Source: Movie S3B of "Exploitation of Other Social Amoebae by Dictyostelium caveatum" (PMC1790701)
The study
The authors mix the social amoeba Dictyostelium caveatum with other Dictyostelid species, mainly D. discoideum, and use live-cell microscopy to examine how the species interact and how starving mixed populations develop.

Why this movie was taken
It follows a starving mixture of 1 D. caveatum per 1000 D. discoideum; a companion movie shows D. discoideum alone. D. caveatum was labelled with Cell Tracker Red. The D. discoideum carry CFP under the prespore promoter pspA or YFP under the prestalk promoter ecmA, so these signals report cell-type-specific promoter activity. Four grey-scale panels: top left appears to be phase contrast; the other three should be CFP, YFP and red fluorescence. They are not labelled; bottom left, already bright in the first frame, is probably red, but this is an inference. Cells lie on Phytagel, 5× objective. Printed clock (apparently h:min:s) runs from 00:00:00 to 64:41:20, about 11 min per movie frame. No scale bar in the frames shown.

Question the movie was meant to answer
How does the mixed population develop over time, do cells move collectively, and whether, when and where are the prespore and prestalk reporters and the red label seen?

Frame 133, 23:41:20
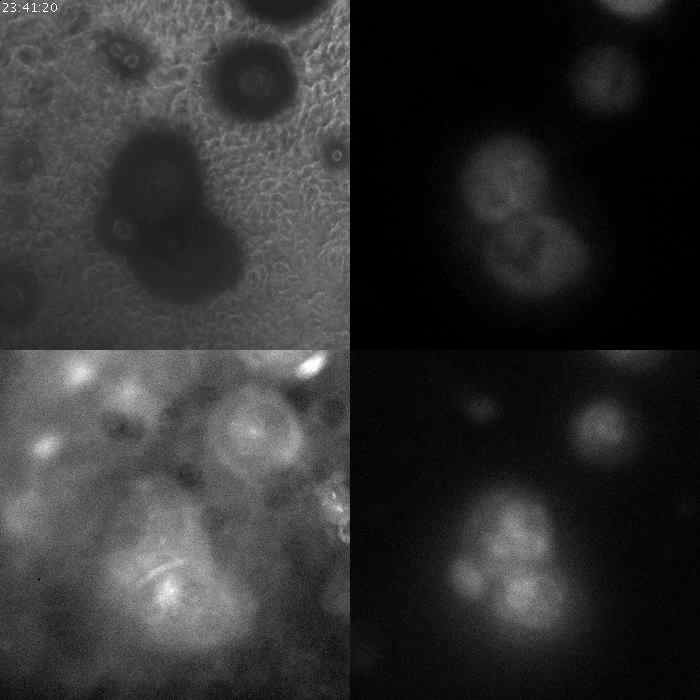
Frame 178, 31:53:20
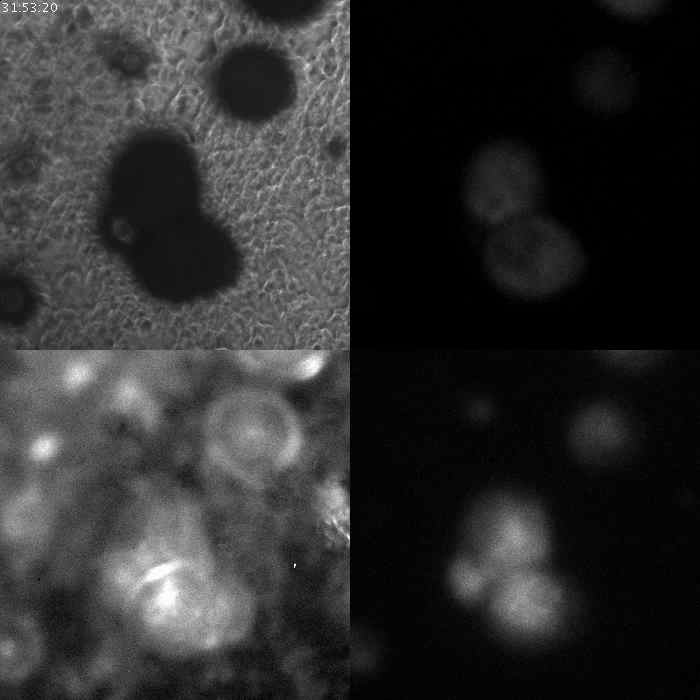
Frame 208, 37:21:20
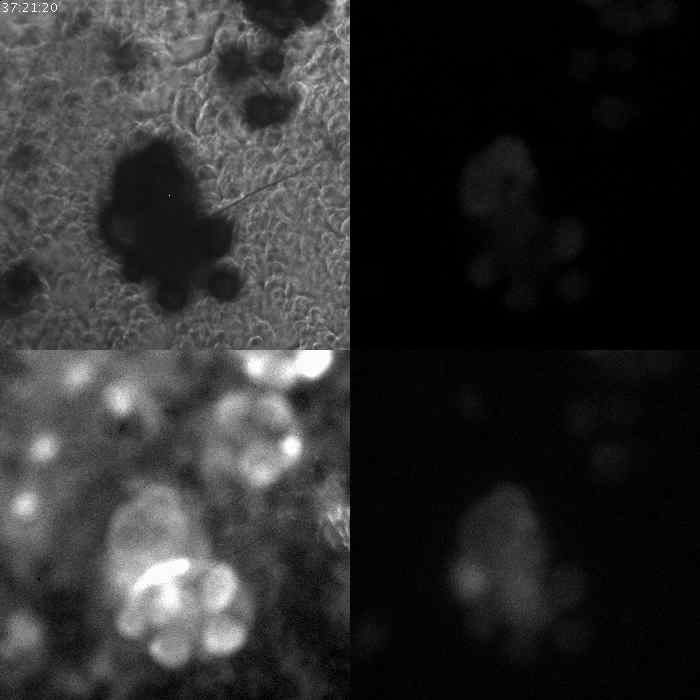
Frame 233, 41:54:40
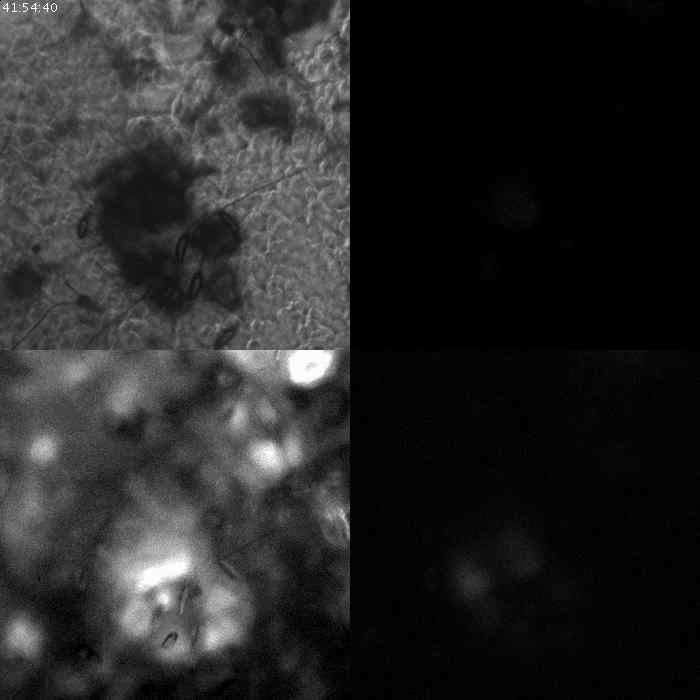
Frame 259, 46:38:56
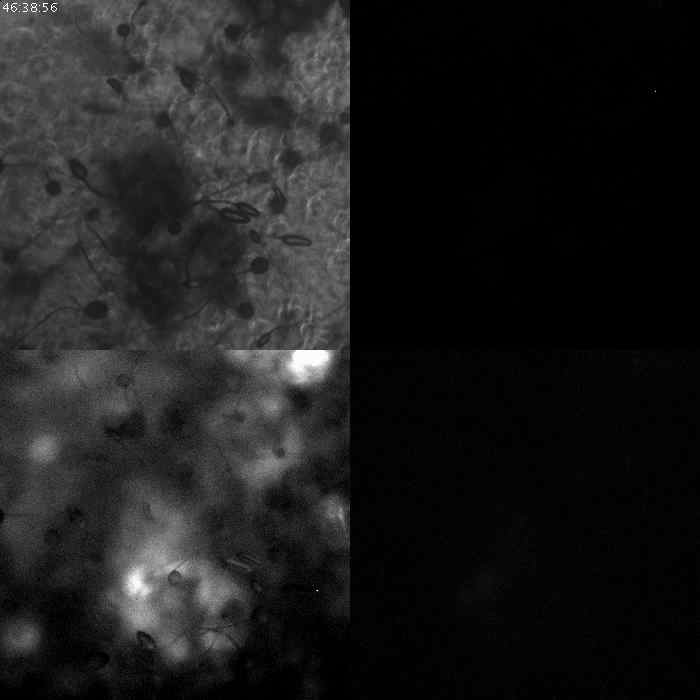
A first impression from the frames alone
Separate mounds break into lobes almost together after a long arrest. Seen: the central mound beads by 34:37 and the upper-right mound is lobed by 35:32. The top-edge mass is also in several bodies by 36:48, and a diffuse red streak at the left margin becomes a compact spot by then. The left mound only buds partly. Inference: if each mound had received its own random number of growing predators, prey exhaustion should be spread out in time. Near-synchrony across masses that differ in size and red content suggests a diffusible signal, a shared starvation state, or predator numbers that scaled evenly with mound size.

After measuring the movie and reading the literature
Predator clusters form in neighbouring mounds within hours
In two films, ten of ten scored mounds of prey amoebae eaten from within by a predatory amoeba gave rise to compact clusters, probably of the predator, within about two to five hours of each other in each film; whether a shared signal or simply similar predator growth sets the timing cannot be told from ten mounds.

Late in this movie arrested mounds change close together in time, and the pixels support this for 5 of 5 scored mounds. The central lower mound shows its first bead at frame 188, the upper-right mound a focus at 191-192, the top mass scallops from about 192, the central upper mound rounds from 194, and the lower-left mound condenses, without splitting, at 200-204. The range is 2.4 h by eye and 1.6 h by a detector comparing each mound with its own earlier pattern. The two scorings disagree on order (rho -0.3), so closeness is firm but sequence is not. The focus loss near frame 131 is about 10 h earlier.

The companion mixture S2B repeats the event in 5 of 5 mounds, more loosely: 3.2 h by detector, 4.6 h by eye. Compact red balls grow inside a persisting shell, so the mounds fill with new aggregates. Two prey-only controls, seen as sampled frames, do not do this.

The cause is untested: predators were not counted per mound, and no mounds sat on separate gels. The first reader expected random predator numbers to spread timing widely and so proposed a signal, a shared state, or even scaling. Time to exhaustion depends on the logarithm of founder number, and its spread falls with the square root of founders, as measured in bacteria. With about 4 h doubling, independent mounds differ by several hours at nominal founders and less if founders are more numerous. S2B fits this. S3B is tight at nominal founders (P 0.01-0.15), and raising founders three-fold fixes the spread but makes exhaustion too early. The model also rests on assumed cell packing and feeding yield.

A test for a local prey clock is divided. In S2B, earlier loss of prey GFP goes with earlier foci (rho about 0.9, exact p 0.07-0.08, n=5). In S3B it agrees with detector times but not with eye times, where CFP runs the other way (rho to -0.6). Mound size and early red content predict nothing consistent. Bleaching also lowers reporters.

The paper already reports the event: Fig. 1C circles several foci in one 36 h mass, and fruiting bodies emerge after about 36 h when prey are gone. Figures 2-4 and Table S1 add no per-mound timing. I favour local growth followed by starvation (about 65%), with a shared trigger possible (about 15%). What is new is small: a timing spread in ten mounds from two films. Many mounds with counted founders, on joined and separate gels, would decide.

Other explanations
1. Diffusible signal or chamber-wide trigger of predator development (about 15%). For: the tight S3B spread at nominal founders; no reproducible link to prey loss in S3B; a shared gel; and D. caveatum is known to secrete a small diffusible molecule (Fig. 4). Against: S2B mounds are spread over 3.2-4.6 h. That known molecule holds prey development back, and D. caveatum is not inhibited by it; no trigger for predator development is known from the paper. Not tested: mounds on separate gels, or a travelling order over many mounds.

2. Shared pace without a trigger: temperature, batch, or predator number rising evenly with mound size (about 15% as the main cause; also compatible with the best explanation). For: S2B lobes at 26-31 h and S3B at 34-36 h, so the gap between chambers exceeds the spread within each. Against or untested: clock zero may differ, n is two chambers, and founders were not counted.

3. Prey escaping arrest with several tips (about 4%). Against: lobes come as prey reporters fade, and prey-only mounds begin tipping by about 10-12 h. Reporter remaining in lobes may be ingested material.

4. Focus, drift or display artefact (about 1%): against it are the flat baseline and agreement of channels.

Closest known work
PMC1790701 (opened, source), nearest: prey exhaustion, then several predator foci in one mound at about 36 h. Left as new: only the mound-by-mound timing in two films and its 1.6-4.6 h spread.

PMC10696051 (opened at passages): spread in time to reach a threshold population falls as 1/(growth rate x square root of founder number), in models and in E. coli and S. aureus with 1-100 founders. Same principle; differs in organism, with no prey or multicellular development.

PMC6889452 (opened at passages): a secreted density-sensing factor controlling aggregation in D. discoideum. Relevant to the signal rival; it concerns prey-species amoebae alone.

The Waddell papers cited by the source did not come up in the search and were not read.

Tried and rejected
- Prey loss as a predictor of onset in S3B: positive with detector onsets, none or negative with eye onsets. Rejected as support. The top mass is cut by the frame edge and reporters also bleach.
- Mound size against onset: S2B rho -0.40/-0.36, S3B 0.67/-0.56 (detector/eye); no consistent relation.
- Early red content against onset: S2B -0.20/-0.05, S3B 0.20/-0.30. This mean brightness is not a founder count.
- Approximate p of 0.037 for S2B: replaced by exact p 0.083/0.067. Thresholds are not independent tests.
- Frame-to-frame red change as an onset detector: fired late on the streak and upper-left groups. The correlation detector misses the first small beads in the central lower mound (eye 188, detector 201). The phase detector on the streak fired at 183 without visible lobing and was not used.
- Red spots as founders: 1,153 in the field, but debris, shed dye and catchment are unknown.
- Phase segmentation merged the central mounds and some S2B mounds; model sizes for these are estimates.

